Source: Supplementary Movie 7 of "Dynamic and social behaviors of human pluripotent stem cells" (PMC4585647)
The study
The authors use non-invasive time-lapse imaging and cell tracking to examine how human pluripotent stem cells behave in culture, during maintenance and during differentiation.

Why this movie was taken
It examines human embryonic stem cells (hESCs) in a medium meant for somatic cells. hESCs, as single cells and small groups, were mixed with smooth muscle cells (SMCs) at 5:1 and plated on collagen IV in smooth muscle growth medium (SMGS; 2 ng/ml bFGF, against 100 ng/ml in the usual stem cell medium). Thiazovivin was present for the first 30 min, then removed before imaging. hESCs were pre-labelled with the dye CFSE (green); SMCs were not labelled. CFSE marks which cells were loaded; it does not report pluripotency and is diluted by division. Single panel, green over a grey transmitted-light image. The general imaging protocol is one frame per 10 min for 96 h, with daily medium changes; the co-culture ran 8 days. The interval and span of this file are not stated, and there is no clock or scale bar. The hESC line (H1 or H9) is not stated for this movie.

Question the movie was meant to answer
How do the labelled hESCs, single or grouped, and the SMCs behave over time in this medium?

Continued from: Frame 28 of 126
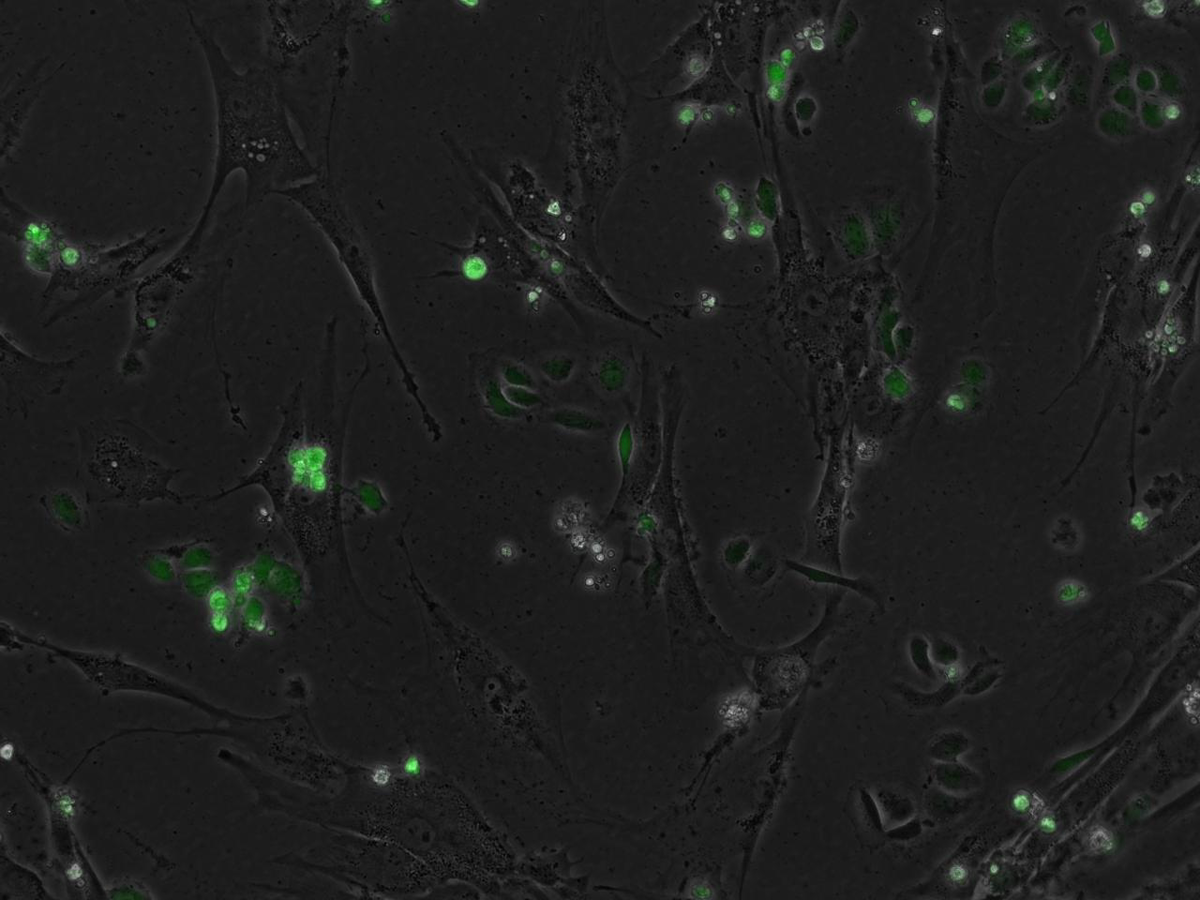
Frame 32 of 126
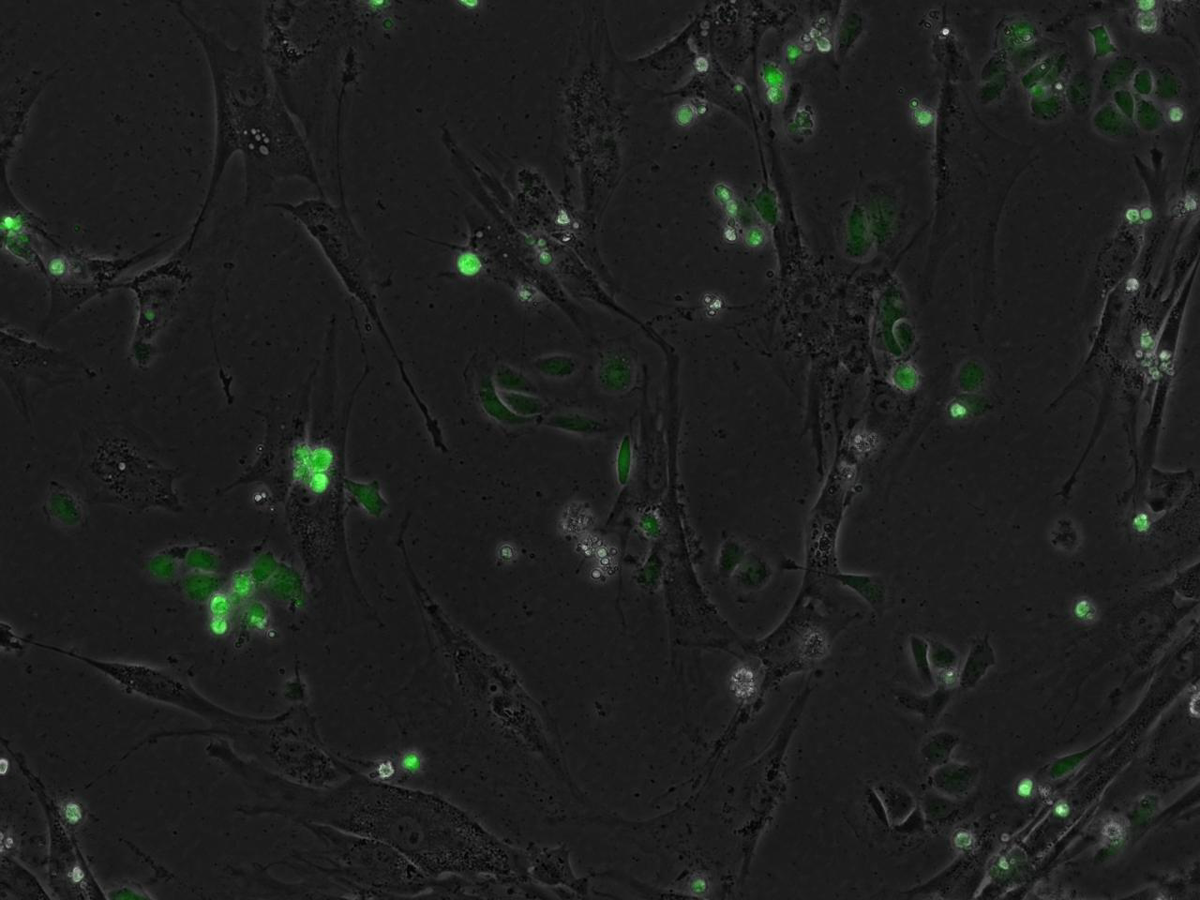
The attached hESCs are still cycling between protrusion and contraction, so low bFGF has not fixed them in one shape. The dark spindle crossing an SMC process broadens at one end into a thin, faintly CFSE-positive fan, suggesting renewed lamellipodial spreading. The lone hESC beside the SMC carrying the bright cluster sends a point toward that SMC, draws it in, then extends again. These reversals further argue against reading elongation as differentiation. The main groups persist without clear division.

Attachment also remains fragile: a compact, weakly labelled hESC near the upper SMCs stays smooth until late, then abruptly becomes knobbly, probably through cortical contraction and possibly early apoptosis. In the bright cluster, some lobes round into smooth spheres while others turn grainy, yet CFSE remains.

The SMCs keep crawling. One extends its tip until it meets another SMC, while the left-edge SMC appears to carry its labelled fragments along, supporting passive transport.

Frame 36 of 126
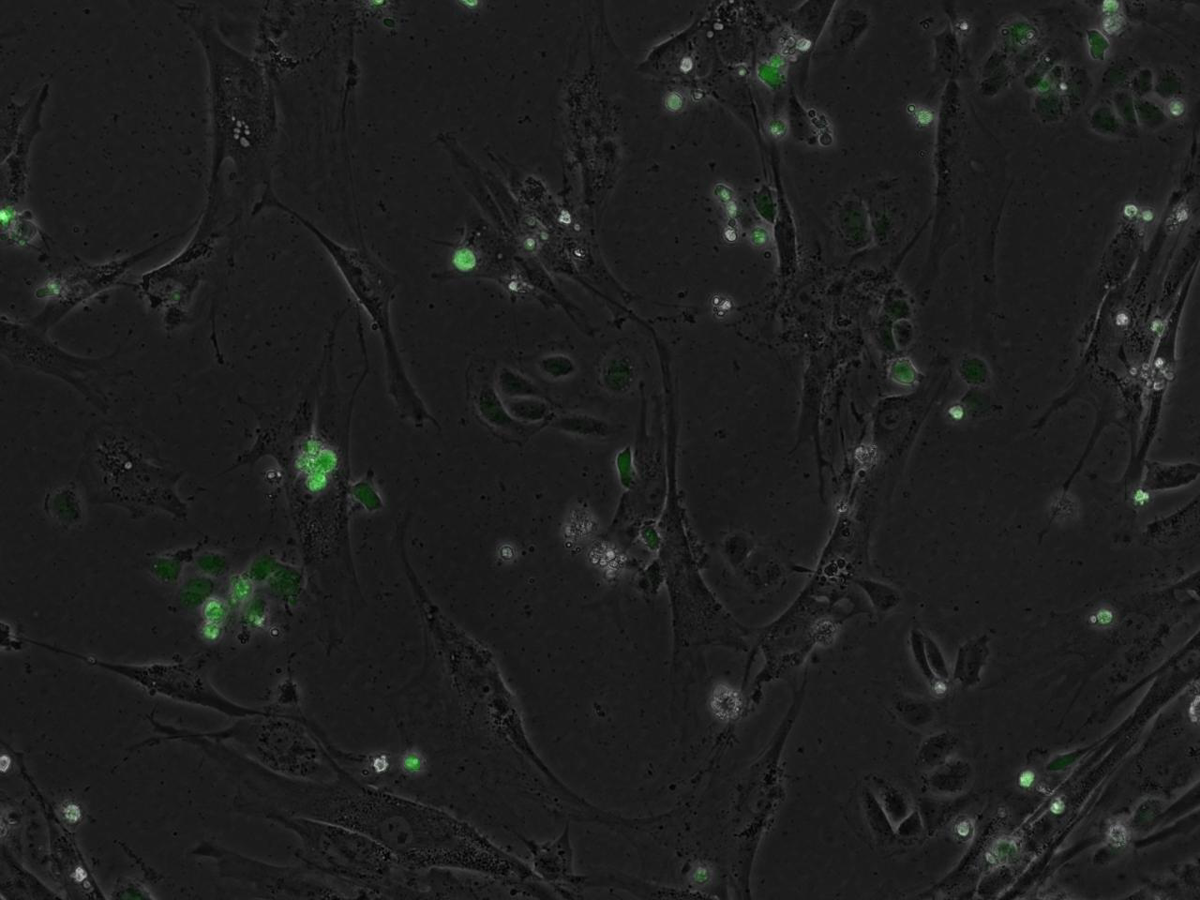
The attached hESCs are mostly pulling in their protrusions, so their bipolar shapes remain reversible. The lone hESC beside the SMC carrying the bright cluster withdraws its point early, briefly lengthens, then becomes blocky. The spindle near the central SMC loses one tapered end, and the faint fan of the cell crossing an SMC process shrinks. Probably contraction outweighs lamellipodial growth in these cells, although the main groups still hold together. CFSE falls across most attached hESCs at once, without a matching rise in number, again fitting imaging or dye loss rather than division.

Death continues in weakly attached cells. A labelled sphere on a left-hand SMC stays round until late, then abruptly becomes a ragged, partly labelled body, and an unlabelled round cell loses its sharp outline, suggesting membrane failure. The bright cluster gains smaller lobes but retains CFSE.

The SMCs remain vigorous: one meets a neighbour at its upper end while its long process broadens into a sheet, and another draws up its lower projection.

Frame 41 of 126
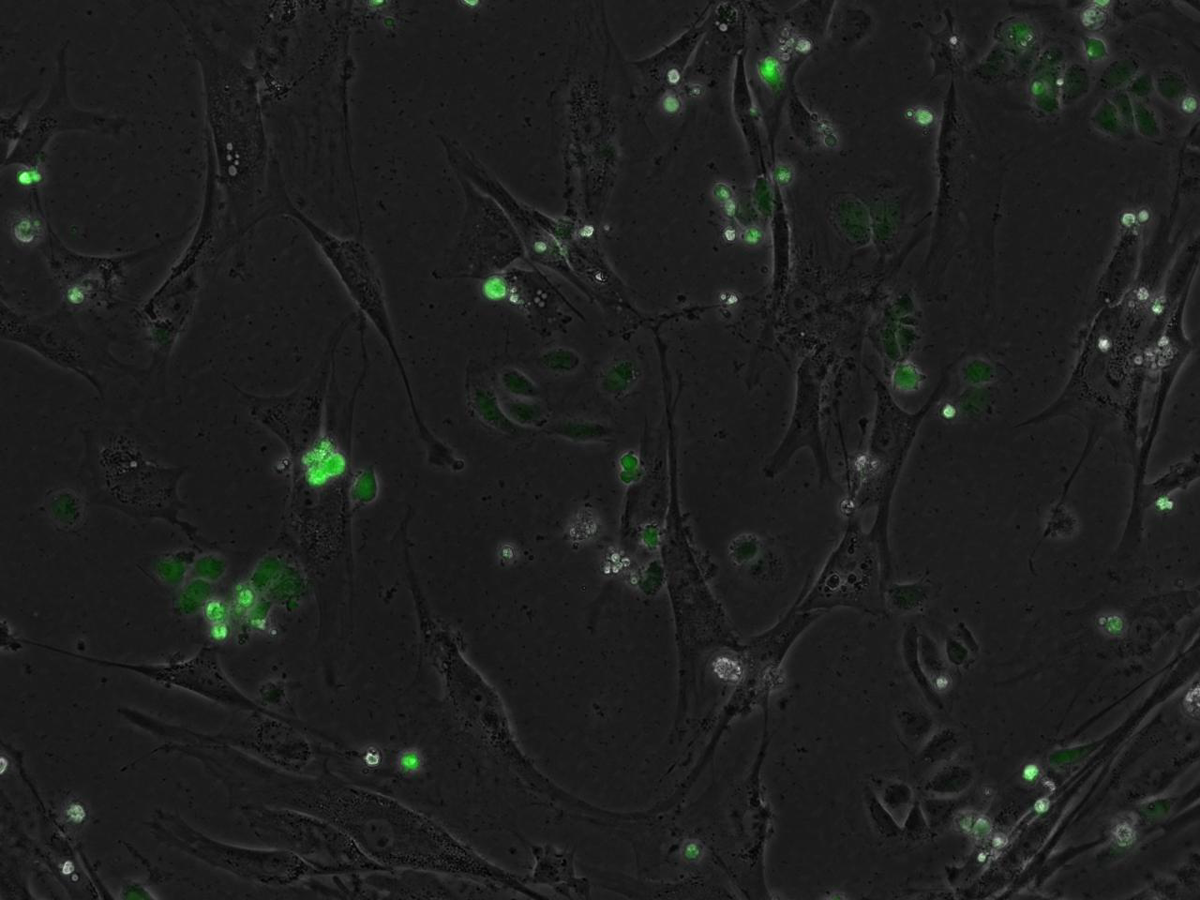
The SMCs are steering by letting competing protrusions resolve. The SMC between the bright cluster and the compact central hESC group forks its leading process into two tips; one tip withdraws and the other keeps going, leaving a thin process with a small broadened end. Probably the better-anchored tip keeps its adhesions while tension along the cell pulls the loser in. A second SMC, above the hESC group, remodels into a broad sheet, and the CFSE-bright sphere and granules attached to it shift together, again favouring passive transport over hESC migration.

The hESCs remain mainly contractile. The spindle beside the central SMC stays elongated at first, then shortens quickly into an unequal, two-lobed body that keeps its CFSE. Renewed blebbing is likelier than cytokinesis, though respreading daughters would overturn that. The lone hESC beside the bright cluster's SMC also rounds, while the main groups hold together without clear division. CFSE brightens across the field late on, which must be an imaging effect because cells cannot regain dye.

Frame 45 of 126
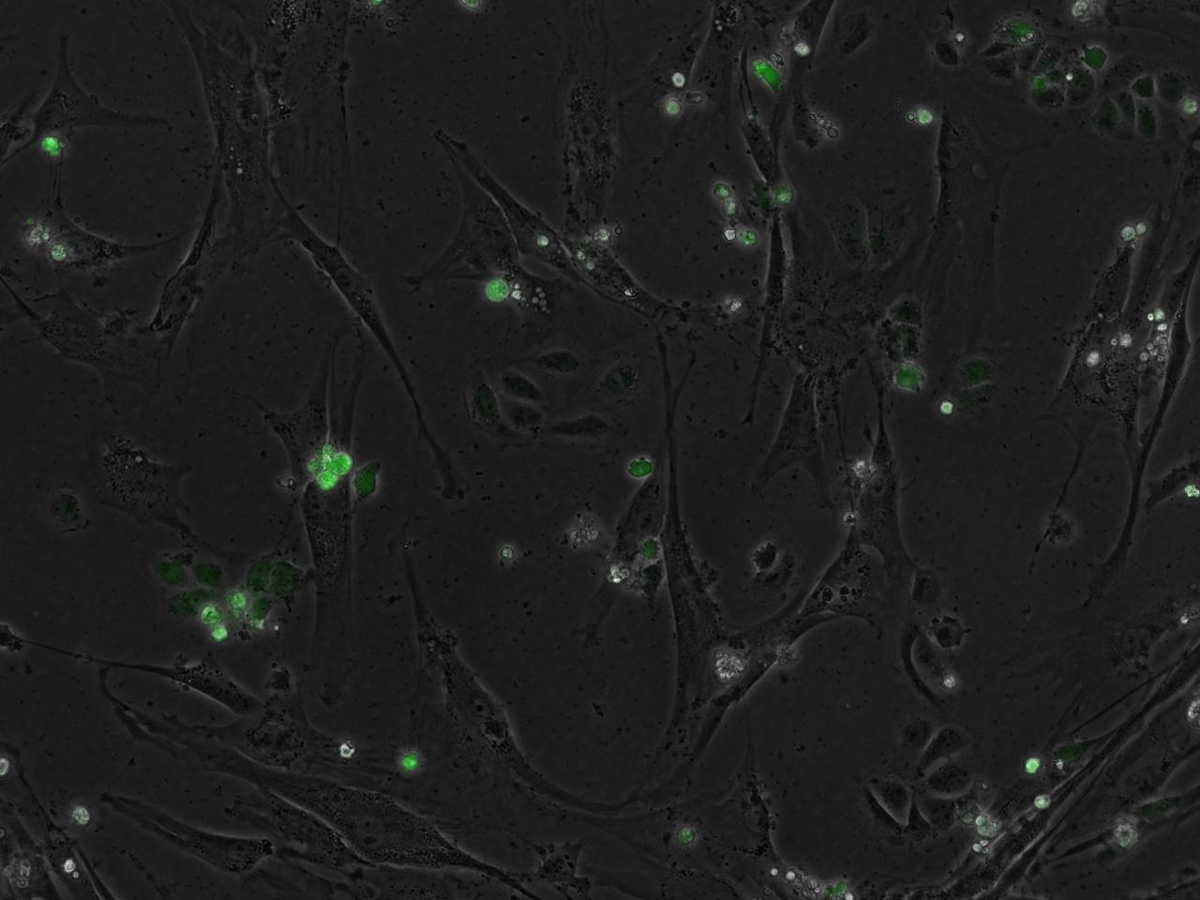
The two-lobed hESC beside the central SMC rounds back into a single oval body that keeps its CFSE. It forms no respreading daughters, so cortical contraction and bleb retraction remain likelier than cytokinesis. The lone hESC beside the bright cluster regains points at opposite ends, another sign that contraction in attached cells is reversible. The faint pair right of the central SMC instead draws in to dark, thick bodies, probably losing grip.

Weakly attached cells fare worse. On the left-edge SMC, a round hESC quickly becomes a grainy heap with small labelled satellites, fitting apoptotic breakup and partial leakage. Another labelled sphere, near the right-hand SMCs, disappears abruptly, more likely by detaching than by lysis, since no heap remains.

The left-edge SMC pushes out a long process as its labelled debris shifts with it, while the formerly forked SMC narrows and advances its tip. CFSE again falls across the field without matching division, so imaging probably explains most of it.

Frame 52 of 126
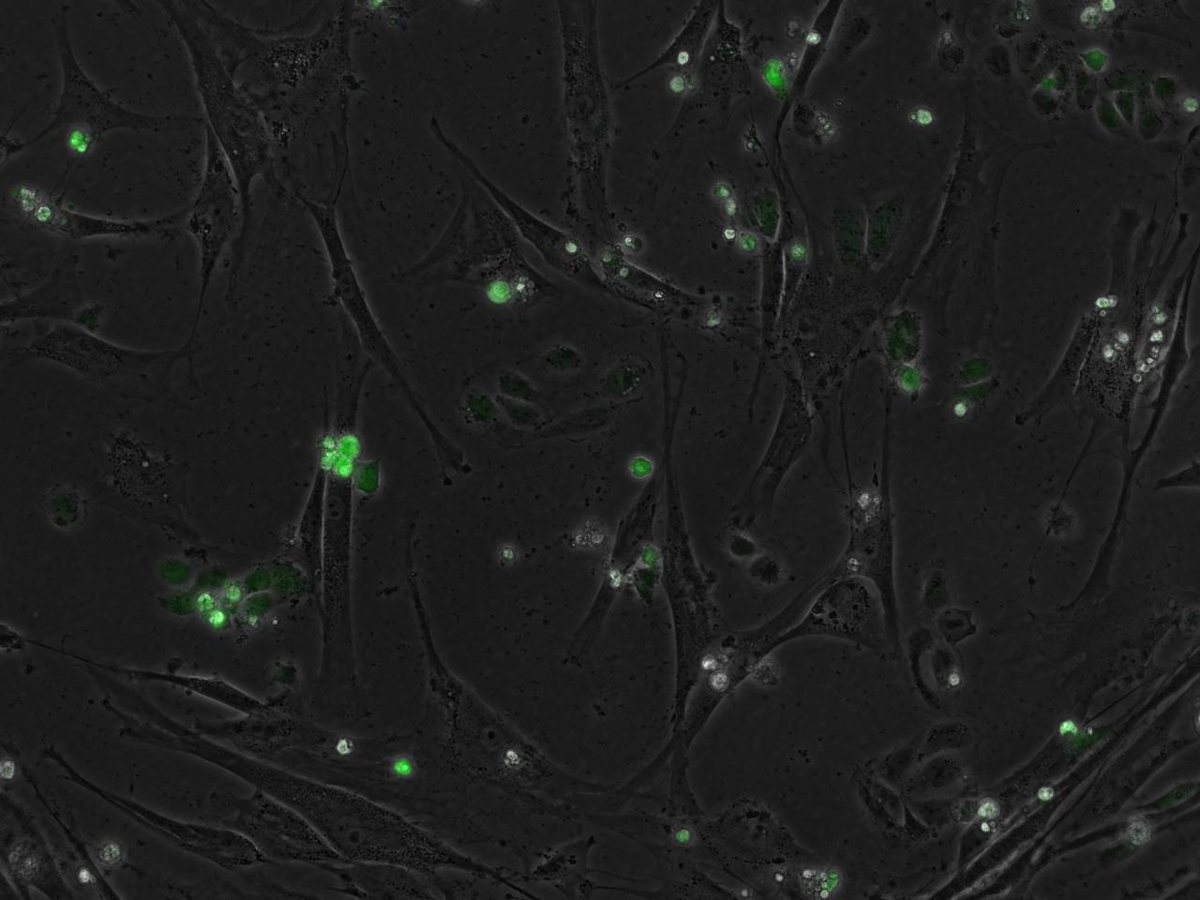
The hESCs are gathering by coalescence: small groups that began apart now press together. In the upper right, two neighbouring groups have closed the gap between them and pack almost as one patch, and in the lower right a short column and a trio of cells come into contact. Probably short-range crawling and new cell–cell adhesions draw them together; merging can enlarge a patch without division. CFSE brightens across the field at the end, again an imaging effect.

The SMCs move mainly by rear retraction and reorganisation around their neighbours. One upper-left SMC draws its body back, leaving a thin tail, while the debris-bearing SMC beside it lengthens until its process reaches a neighbour. Next to the bright cluster, another SMC pulls in its side sheet and narrows alongside its neighbour. Probably adhesions on the losing side release while actomyosin tension brings the body in. The labelled debris again shifts with its SMC.

The cluster separates into clearer lobes but keeps its CFSE, and the lone hESC beside it loses its points and becomes blocky. The formerly two-lobed hESC by the central SMC is now a smooth sphere, with no daughters, further weakening cytokinesis. A labelled sphere on a left-hand SMC becomes two-lobed, probably by blebbing.

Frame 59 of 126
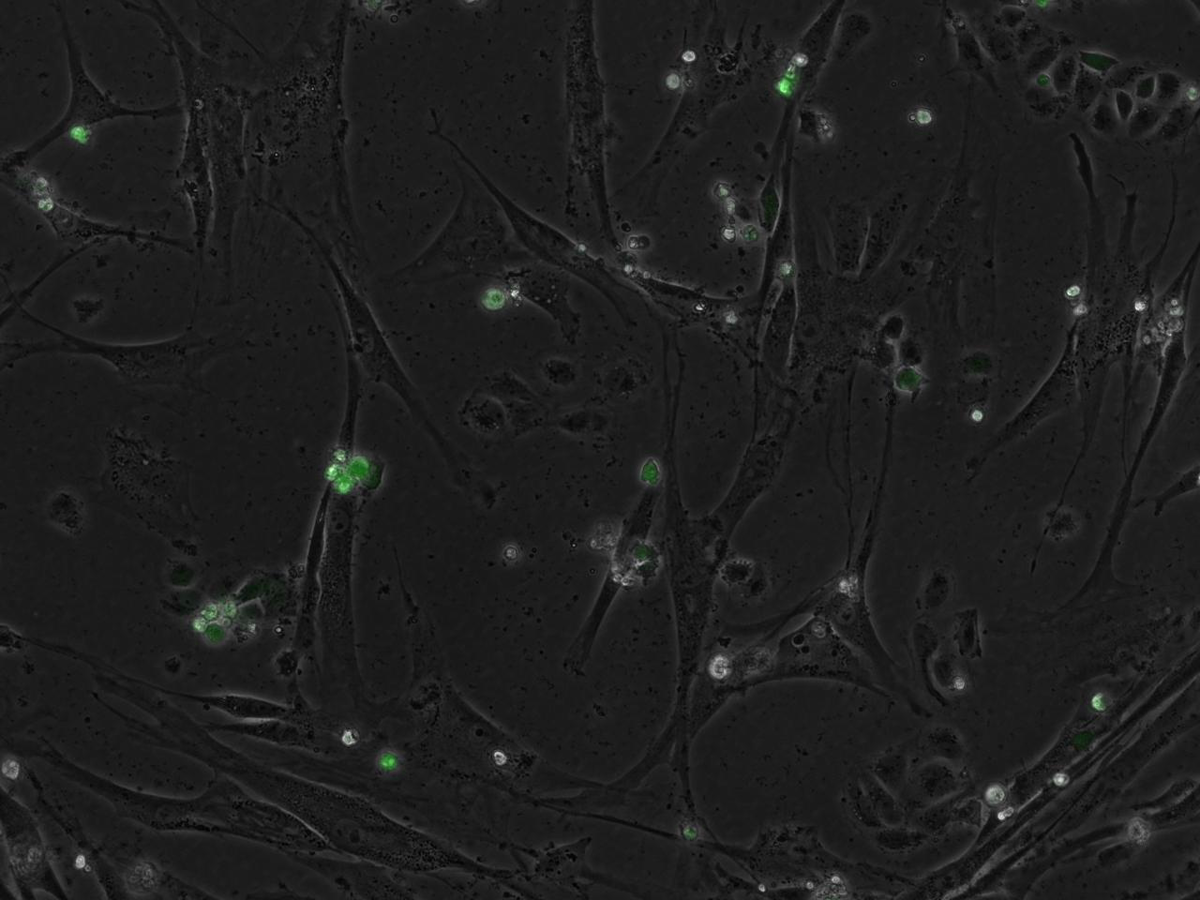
Rounding and shape change affect several weakly spread hESCs, while contacts with neighbours still allow recovery. Right of the central SMC, two smooth, compact hESCs become a knobbly, granular heap late in the interval. This fits contractile blebbing and partial detachment, which may or may not lead to apoptosis. On the neighbouring SMC, the long-standing unlabelled granular body becomes a smoother, refractile sphere; it is probably a dead cell or debris.

Farther right, a small row of hESCs first squeezes into one elongated, labelled body against its CFSE-bright neighbour, then opens again into separate, smooth, dark cells within a few frames. No fragments are shed, so this is better read as a collective contraction and relaxation of joined cells than as breakup. The member count before and after is similar, so division is not needed either.

Elsewhere, the smooth sphere near the central SMC regains a pointed outline, so its rounding was not terminal. In the upper-right patch, a CFSE-bright cell that arrived separately flattens into a wedge between neighbours, probably supported by adhesion. The blocky hESC beside the bright cluster is drawn against it.

The SMCs keep migrating: one shifts its thick body down its leading process, and a lower one thins and withdraws its upward process. CFSE drops abruptly field-wide at first, so imaging explains that step better than dilution.

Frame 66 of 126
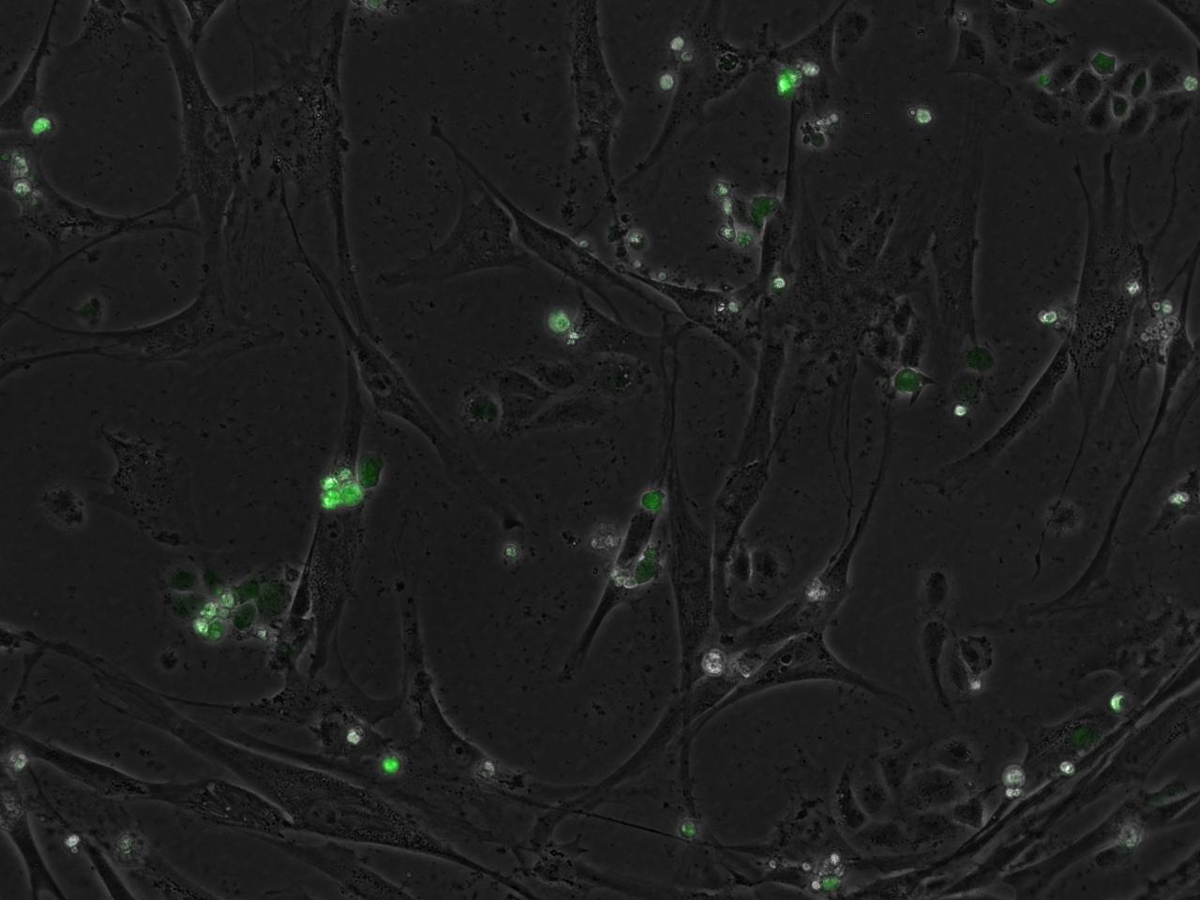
Grip on the substrate is returning to several hESCs, so blebbing is often not final here. The knobbly heap right of the central SMC resolves into smooth, compact bodies, which fits bleb retraction, probably as cortical contraction eased. In the small group of weakly labelled hESCs in the open left of the central SMC, cells flatten and lie more closely side by side, probably by spreading and tightening their contacts. The spindle beside the tall upper SMC becomes broad and polygonal, while the pointed hESC near the central SMC contracts early, then widens again, so elongation remains reversible.

The SMCs supply most of the net movement. A small SMC crawls steadily toward its neighbours with a CFSE-bright sphere at its rear, and the left-edge SMC likewise shifts its labelled cargo, so both spheres are probably towed. The late field-wide CFSE rise is again an imaging effect.

